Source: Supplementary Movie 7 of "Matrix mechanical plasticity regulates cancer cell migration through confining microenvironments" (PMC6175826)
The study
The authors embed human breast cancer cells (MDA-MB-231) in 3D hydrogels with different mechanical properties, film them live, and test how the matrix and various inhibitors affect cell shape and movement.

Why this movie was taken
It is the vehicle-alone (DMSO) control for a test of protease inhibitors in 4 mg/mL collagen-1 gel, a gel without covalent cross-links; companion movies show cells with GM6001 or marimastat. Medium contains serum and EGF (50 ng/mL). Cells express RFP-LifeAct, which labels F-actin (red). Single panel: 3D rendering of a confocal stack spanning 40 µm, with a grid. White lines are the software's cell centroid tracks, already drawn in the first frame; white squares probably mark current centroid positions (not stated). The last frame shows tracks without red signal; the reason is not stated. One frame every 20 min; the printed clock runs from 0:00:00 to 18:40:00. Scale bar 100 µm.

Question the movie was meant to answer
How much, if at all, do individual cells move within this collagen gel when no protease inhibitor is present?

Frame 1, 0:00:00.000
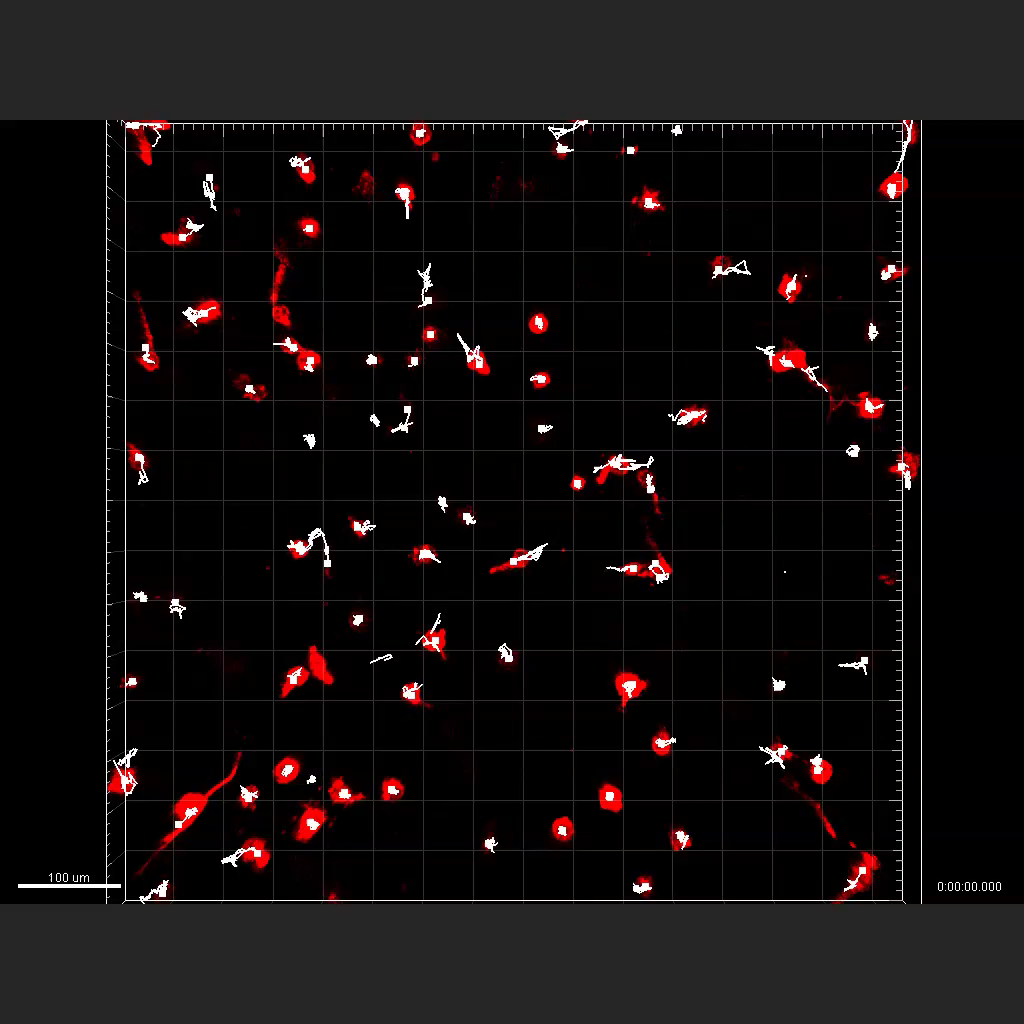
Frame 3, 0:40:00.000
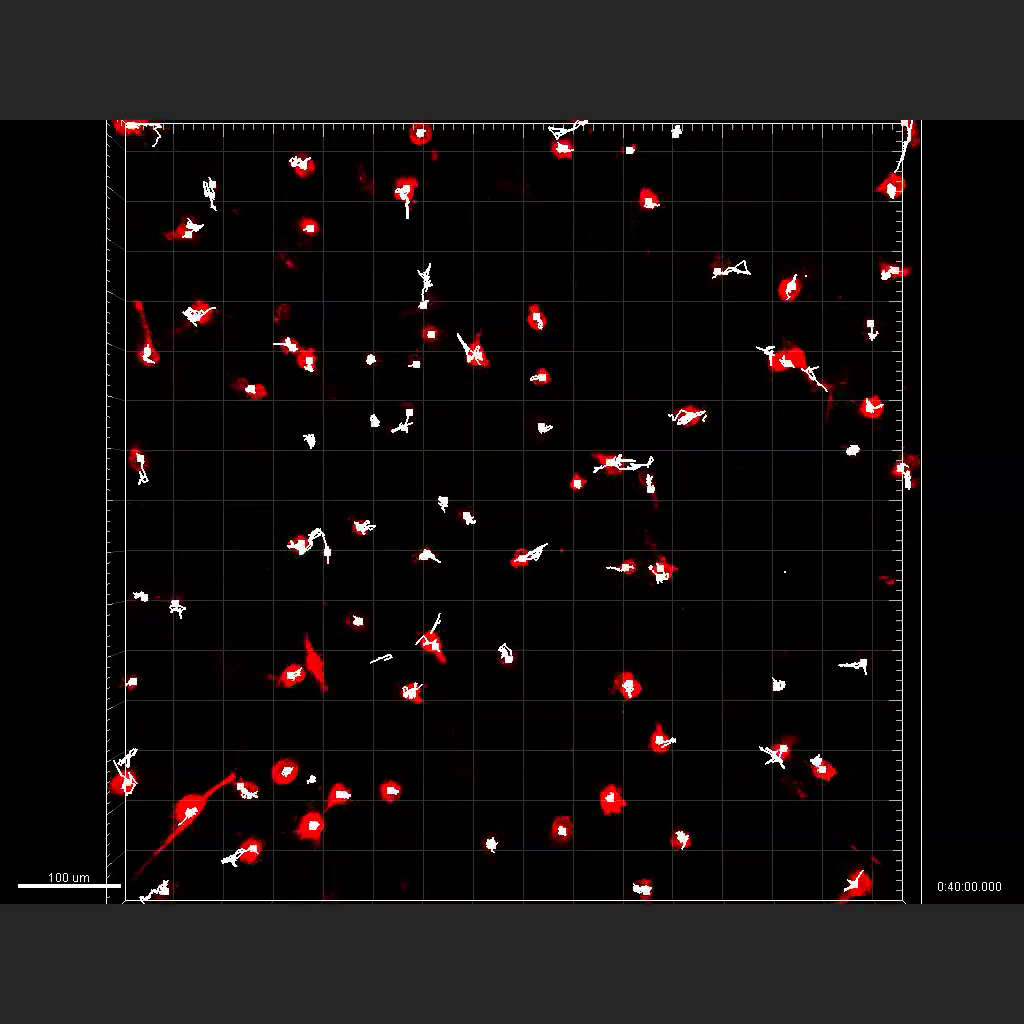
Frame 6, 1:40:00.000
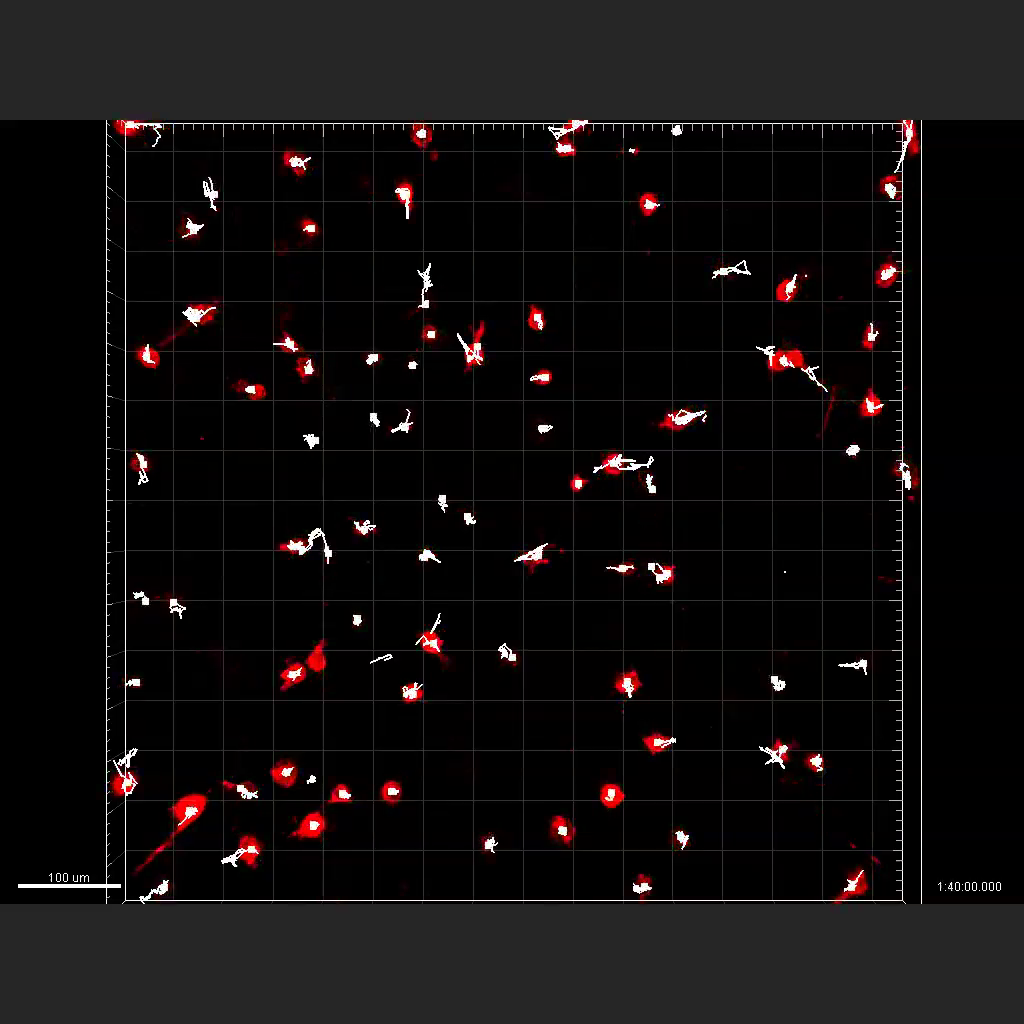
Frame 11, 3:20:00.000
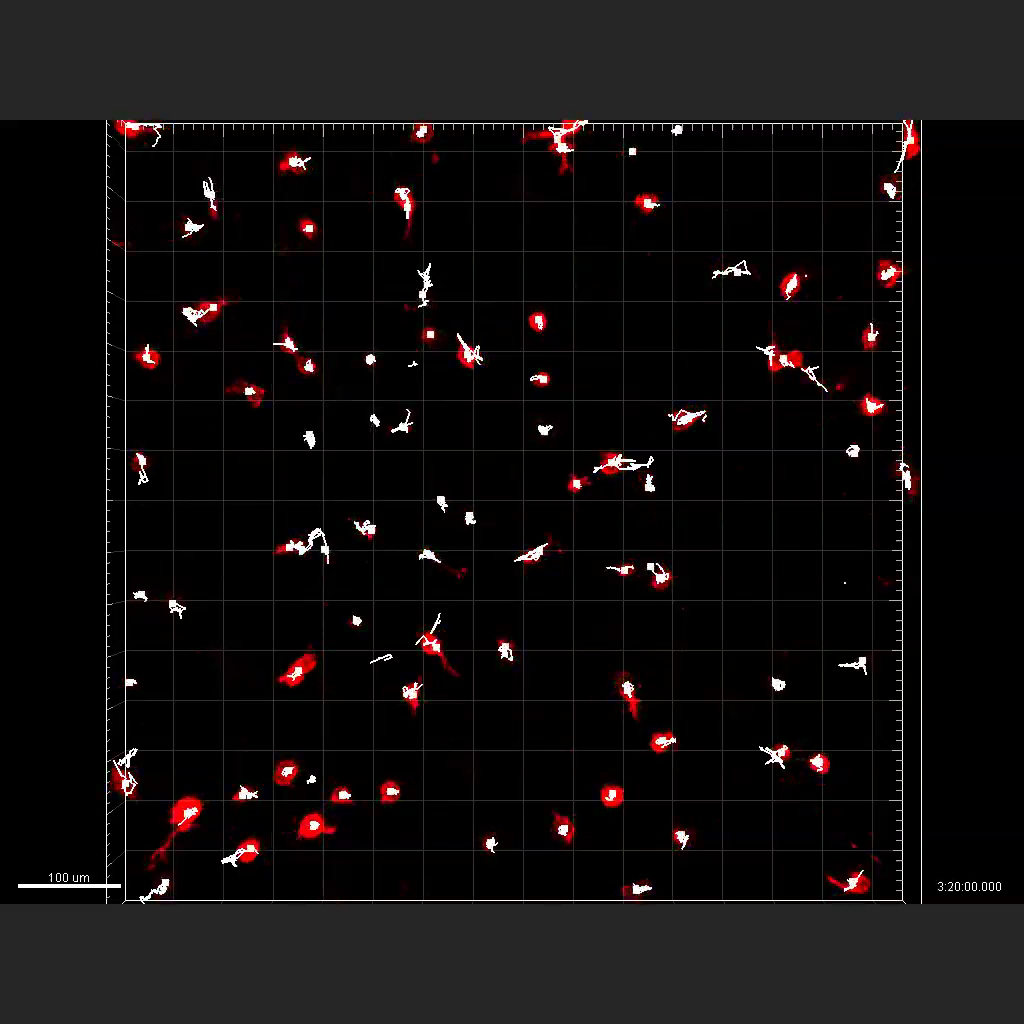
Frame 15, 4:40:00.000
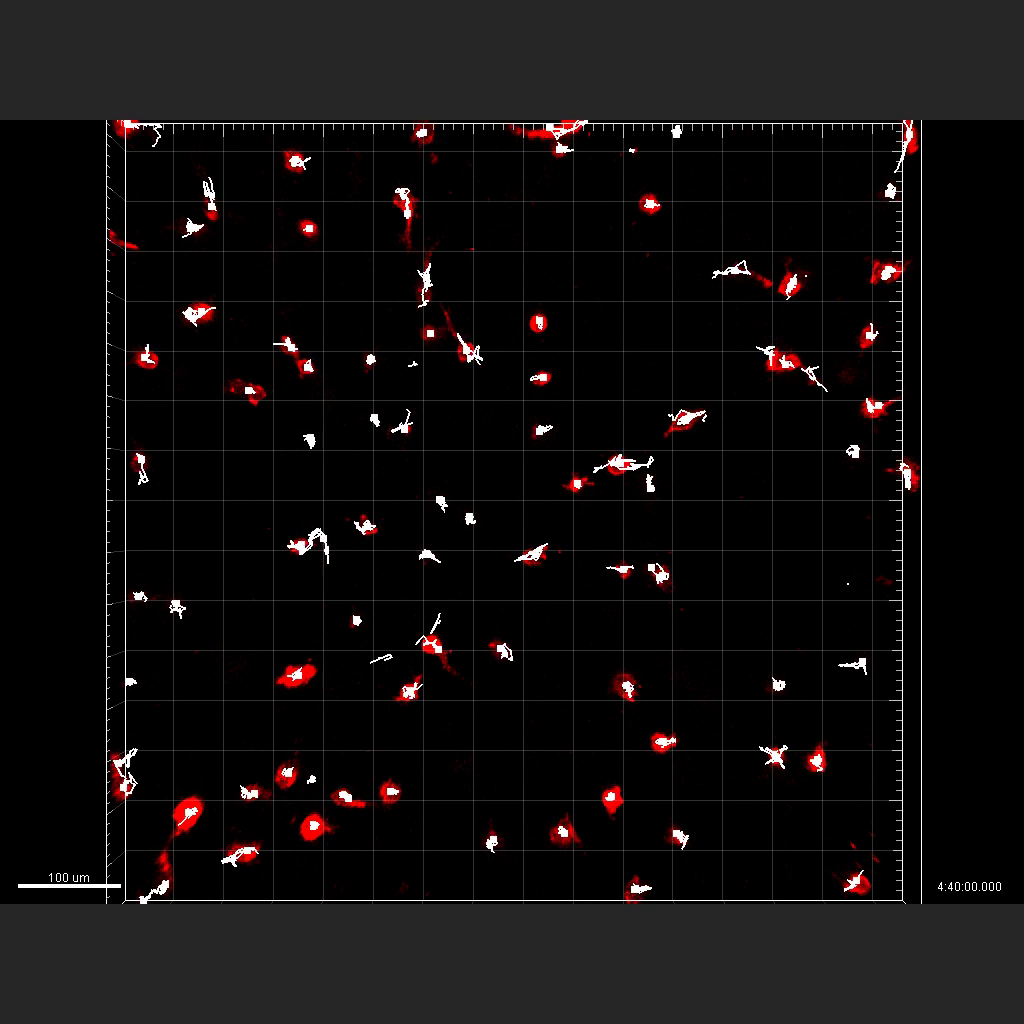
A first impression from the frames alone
Clear body displacement occurs mainly where two adjoining bodies separate. Seen: the clearest relocations are the parting central bodies and the upper-right body that leaves its adjoining partner along a process. Right of centre, two masses also come apart. Isolated cells with equally long or lasting processes mostly stay put. Inference: separation after division, repulsion on contact, or using a partner as a mechanical anchor may help a body move where a lone cell slips. The cases are few and chosen after the fact.

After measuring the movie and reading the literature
Big shifts at splitting bodies, mostly measurement effect
In one collagen movie all five of the largest cell-body shifts sit where one red shape becomes two, but the pattern fades once the jumps that splitting itself causes are left out and is absent in one of two companion movies; one clear case looks like an ordinary cell division.

The question was whether cells in this collagen control move mainly where adjoining bodies part, and whether a partner helps them move.

What counts against a general rule comes first. Splitting an outline moves its centroid even if no cell migrates. When merge and split steps are left out, 5 of 17 bodies near a split and 5 of 35 others exceed the paper's 14 um mark, which is not a detectable difference (p=0.19). Marimastat shows no association (1 of 13 v. 3 of 31) and GM6001 only a weak one (6 of 31 v. 1 of 27). Touching cells did not outpace solitary ones in this movie. Positions in depth, nuclei and forces, which a partner-assisted mechanism would need, cannot be measured from this rendering.

The first reader's visual impression nevertheless has a basis. Uncorrected, 5 of 17 bodies near a split-like event exceed 14 um and 0 of 35 others do, though this test was designed after looking and some of the five are centroid jumps.

Of four named sites, one is clear. At the centre there is one body, not two, for nearly twelve hours. It withdraws its processes, stays round for about an hour, becomes two-lobed, stretches with a process at each end and parts into two smaller bodies, which travel about 29 and 34 um. This is probably a division with daughters spreading apart; that is inferred. Right of centre, one body rounds and splits but its parts rejoin for about four hours; a second site is too dim and overlapping to call. At upper right two bodies touch from the first frame, and one later moves along its own process and appears as two.

Anchoring and repulsion remain untested and are not favoured: the upper-right pair stayed close for about thirteen hours, one split rejoined, and the central event did not begin as two cells. An apparent lone traveller with GM6001 is not a secure counterexample, because its body could not be measured. A Marimastat body that looks isolated moved about 15 um.

The paper plots this experiment in Supplementary Fig. 6d without separating divided, touching and lone cells, and searches found no mention of division. The nearest paper opened, PMC7887597, from the same laboratory, shows these cells pushing on collagen as they divide. What would be new, that post-division separation enters migration counts, rests here on one clear event. The finding is mostly ordinary.

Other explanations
1. Partner as mechanical anchor: about 5%. For: 1 upper-right body starts beside a partner. Against: it moves along its own process, as traction on collagen would give. No force readout.
2. Contact repulsion: about 10%. For: bodies part in opposite directions. Against: upper-right pair stayed touching or close for about 13 h; (686,416) re-touched; the centre began as one body.
3. Two cells at different depths: about 25% for (614,466) and upper right, about 15% for the centre. For: a 40 um stack is projected and dim bodies overlap. Against, at the centre: rounding then symmetric elongation.
4. Real post-division displacement as a general contributor: about 12%. For: centre. Against: 1 clear event, no Marimastat association, corrected p=0.19.

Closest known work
Nearest: PMC7887597 (opened), same laboratory and cell line in collagen; dividing cells push collagen outward along the mitotic axis, also with protease inhibitors. Same: one cell becomes two with elongation. Differs: follows mitosis, not displacement over the following hours or its share of tracked migration.
PMC4872764 (opened): HT1080 and MDA-MB-231 divide round or elongated in 3D collagen, the long axis predicting the division axis. Differs: passages read do not measure how far daughters move.
Titles and openings only: PMC5702049 (30% of sisters separate in intestinal organoids), PMC4058079 (Eph-driven repulsion in prostate cancer cells, 2D and spheroids), PMC6342997 (cancer cells migrating on fibroblast protrusions in collagen).
Left as new: only the unproved suggestion that post-division separation enters migration counts.

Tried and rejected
Contact-class tests: no effect in main or Marimastat; GM6001 larger for touching (7.9 v. 4.8 um, printed p=0.00) but clumps are over-split. Drawn tracks as displacement: squares jump on to processes and overlays merge. Dim-cell following: threshold-dependent (10.9 or 21.9 um), then the script stopped. Apparent lone shuttling cell in GM6001: the centroid square moves about 50 um (track about 65 um), but two intensity-profile attempts failed, locking on to a neighbour or grid lines, and other processes enter its crop at frames 20 and 38, so it is NOT used as a clean lone-cell counterexample. My first draft overstated it. Two of the three Marimastat 'solitary' movers in a check sit in or beside one diffuse haze at about (225,690); (513,758), 15 um, is the cleaner lone mover.

